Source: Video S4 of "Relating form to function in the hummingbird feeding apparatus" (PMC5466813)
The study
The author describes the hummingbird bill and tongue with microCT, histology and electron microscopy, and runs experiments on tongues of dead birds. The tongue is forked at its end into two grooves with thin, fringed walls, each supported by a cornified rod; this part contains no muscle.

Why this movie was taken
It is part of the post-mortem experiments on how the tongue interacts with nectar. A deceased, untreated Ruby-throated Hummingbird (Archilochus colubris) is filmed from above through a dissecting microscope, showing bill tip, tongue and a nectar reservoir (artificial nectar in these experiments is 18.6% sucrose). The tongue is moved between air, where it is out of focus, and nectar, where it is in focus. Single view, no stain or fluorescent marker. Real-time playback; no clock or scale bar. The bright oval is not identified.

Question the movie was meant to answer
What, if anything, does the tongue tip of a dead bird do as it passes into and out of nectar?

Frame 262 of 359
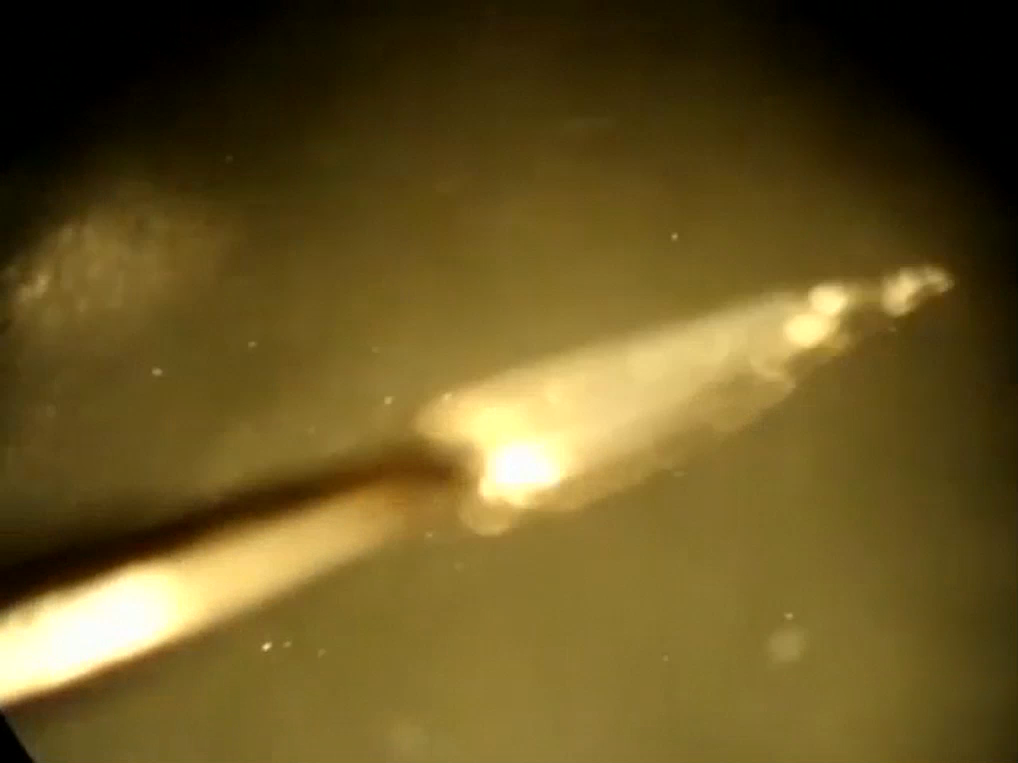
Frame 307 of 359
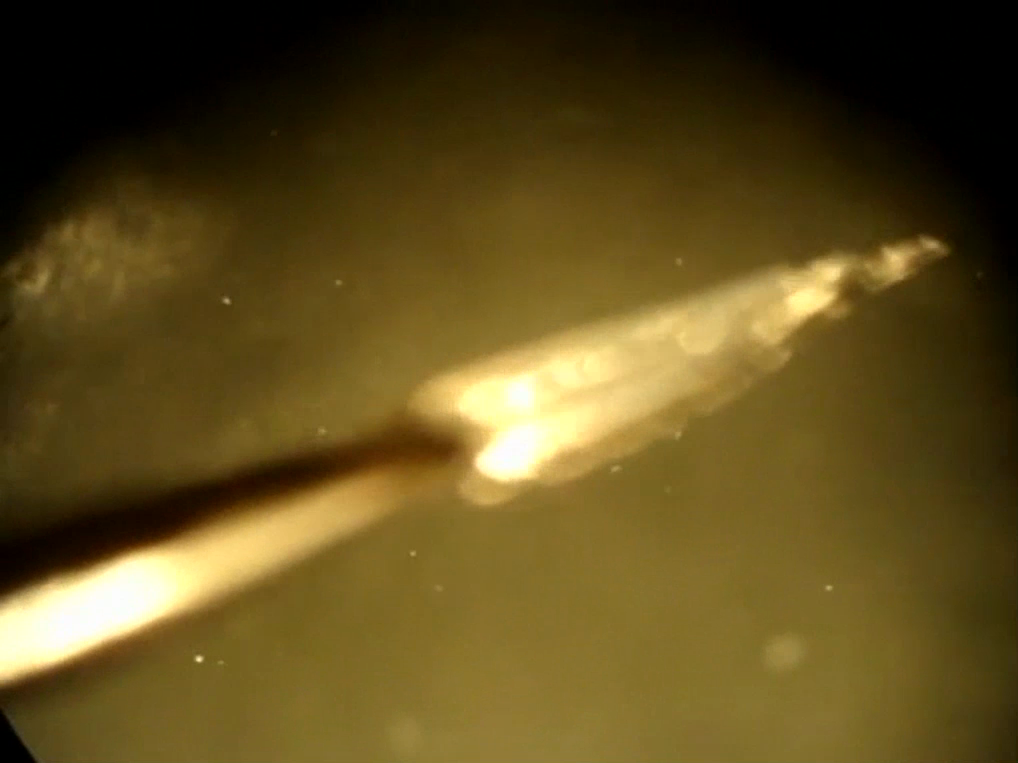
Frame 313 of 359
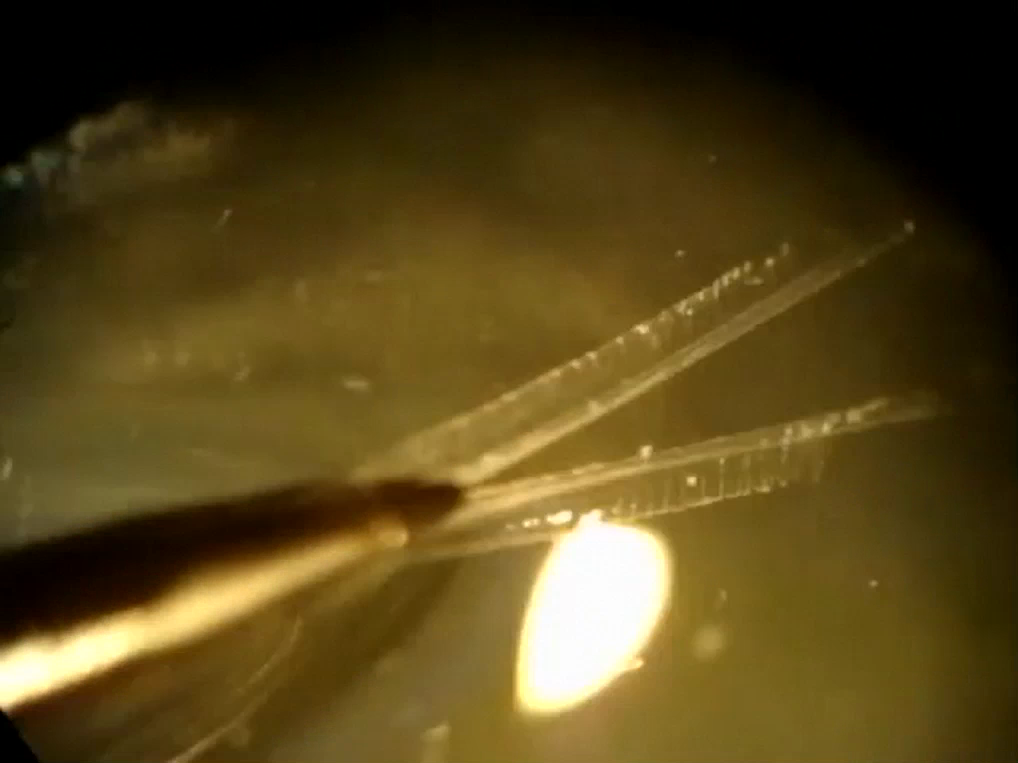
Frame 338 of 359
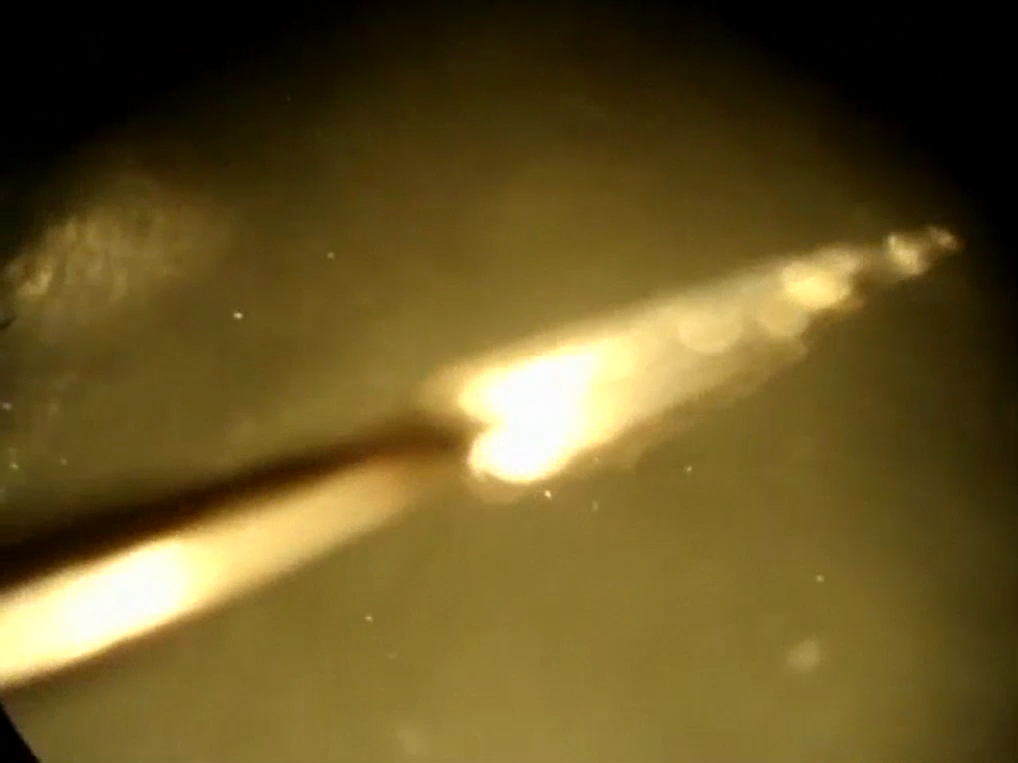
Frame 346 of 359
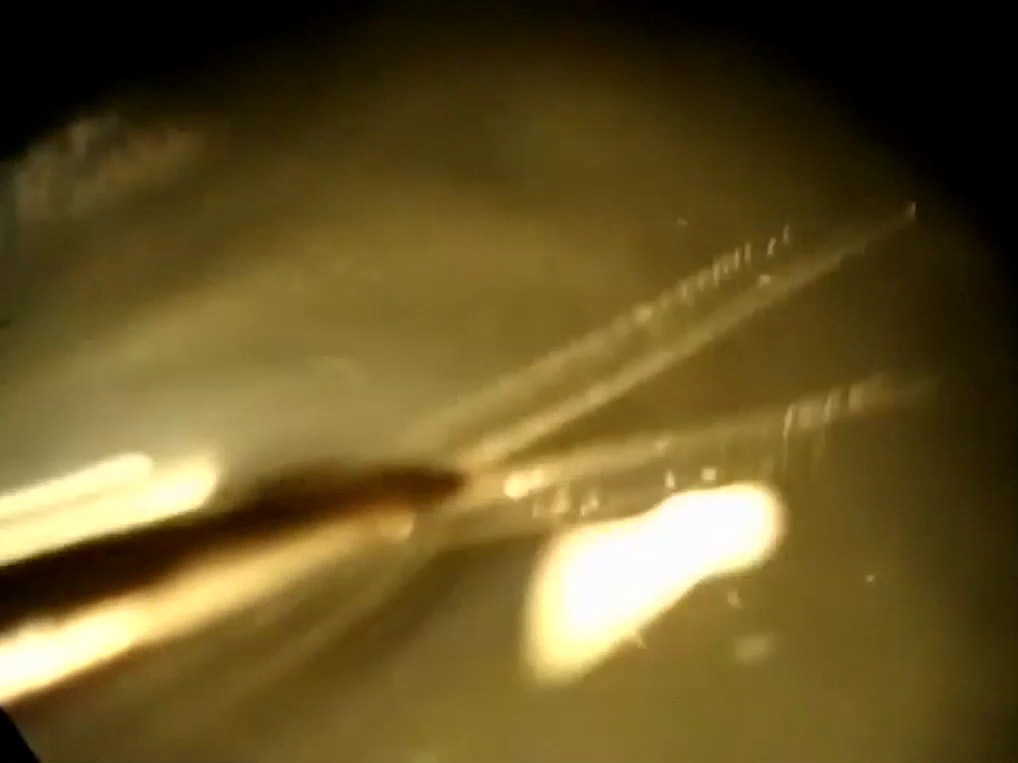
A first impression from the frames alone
The closing zip runs backward when the half-lifted tongue dips, so each stretch of tongue responds to its own liquid cover. Seen: the near part bundles while the outer ends stay spread under nectar; a slight dip shortens the bundle and it then lengthens again before the whole tip leaves. Inference: the join is a moving balance between film tension and keratin stiffness at the local surface, not a triggered all-or-none closure. The background does not mention partial reversal, which argues against a latch and weakens whole-tongue drag as the main cause.

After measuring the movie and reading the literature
Half-lifted dead hummingbird tongue briefly reopens when dipped
In one of twelve lifts out of nectar, a dead hummingbird's half-lifted tongue seems to have been lowered slightly and lifted again, and its bundled part shortened and then lengthened, as expected if the tongue is pinched together where it leaves the liquid.

A hummingbird's tongue ends in two thin, fringed branches that spread in nectar and stick together in air. The first reader saw, during one lift of a dead bird's tongue, the stuck part become shorter and then longer before the tongue left the nectar. That is in the pixels, in 1 of 12 withdrawals, and in five distinct pictures, because every third frame is a copy.

What could not be tested comes first. There is no side view, so the waterline was never measured, and neither film tension nor keratin stiffness was altered.

The bundle reaches about 290 px from the bill tip in frame 289, 275 in 290, 150 in 292 and 185 in 293; by 295 the whole tongue is bundled. The threshold fails on fully submerged and fully lifted frames, so only this order counts. Glare slides along the same place and might mimic a moving bundle. The gap between the branches, read away from the glare, argues otherwise: it stays at 112-123 px in 17 measurable submerged frames, is unresolved in 289 and 290, then 92 px in 292 and 77 px in 293. The bill image shifts in the matching direction, but by only a few pixels and not reliably.

The simplest account is that the join lies where the tongue crosses the liquid surface and follows that crossing both ways. Dead tissue rules out muscle, and reopening argues against a locked closure. Two results narrow the first reader's claim. After the dip the branches are closer than in first lifts at similar positions of the oval reflection (92 against 99-108 px; 77 against 99 px), which hints at a lag in two frames. And the outer branches draw together while still looking submerged, so stretches do not respond independently, unless the curved surface distorts the view. Drag is weakened, not excluded.

Nothing repeats it firmly. Frames 245-250 show a small emergence and re-submergence at the bill tip, but the gap hardly changed. The paper's other movies show the setup, one entry and a skull.

The mechanism is known. The source paper says the immersed area opens while surface tension holds the grooves together in air, and Fig. 8A shows both states on one half-dipped tongue. A 2019 review says fringes of living and dead tongues close at the plane of the interface during withdrawal. What is left is the brief two-way movement, which follows naturally from that. I did not find it in print, but the primary 2011 paper could not be opened.

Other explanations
1. Raised meniscus and glare sliding over an unchanged fork. For: glare and oval move together (rho 0.93 over 31 frames) and the curved surface refracts. Against: the gap away from the glare leaves the submerged range (112-123 px) and partly returns. Probably part of the apparent length; 15% as main cause.
2. Drag from upward motion. Against: the bundle is nearly unchanged from 289 to 290 when movement is small, but one step does not exclude it. 5%.
3. Latched, all-or-none closure. Against: partial reopening at 292. A partial lag (hysteresis) is not excluded and the narrower gaps in 292-293 lean toward it. 5% for a true latch.
4. Duplicate or spliced frames. Copies are adjacent and cannot make a reversal, but cut the evidence to five pictures.

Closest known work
PMC7671138 (opened, passages), nearest: reviewing Rico-Guevara & Rubega 2011, it says living and post-mortem tongue tips separate and fringes unfurl on contact, and on withdrawal surface tension makes each fringe start closing just before the air-nectar interface and be fully closed at its plane. Same: closure set position by position by the interface, without muscle. Left over: the two-way movement of the join during one incomplete lift.
PMC3111265 (2011 primary paper): tried, not in the open collection; a reversal there cannot be excluded.
PMC12117096 (opened, passages): hummingbird-inspired grooved sheets close by capillary forces on withdrawal; no partial reversal in passages seen.
PMC10112966 (opened): only reference-list matches.
PMC5466813: source paper.

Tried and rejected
Glare end as sole measure (sits on the moving surface). Bill blur and dark-line position as height (not monotonic). 259-260 as a second reversal (contradictory, tiny). 245-250 as a second bundle reversal (gap barely changed). Correction to my first draft: frames 56 and 164 belong to exits, not entries; entries with the tip touching and the tongue still bundled are 44, 65, 206 and 344. Entry against exit for hysteresis: run in a check, but the tracker resolved no gap in the key entry frame 146. Literature searches 12, 29, 30, 31, 32 gave nothing closer.

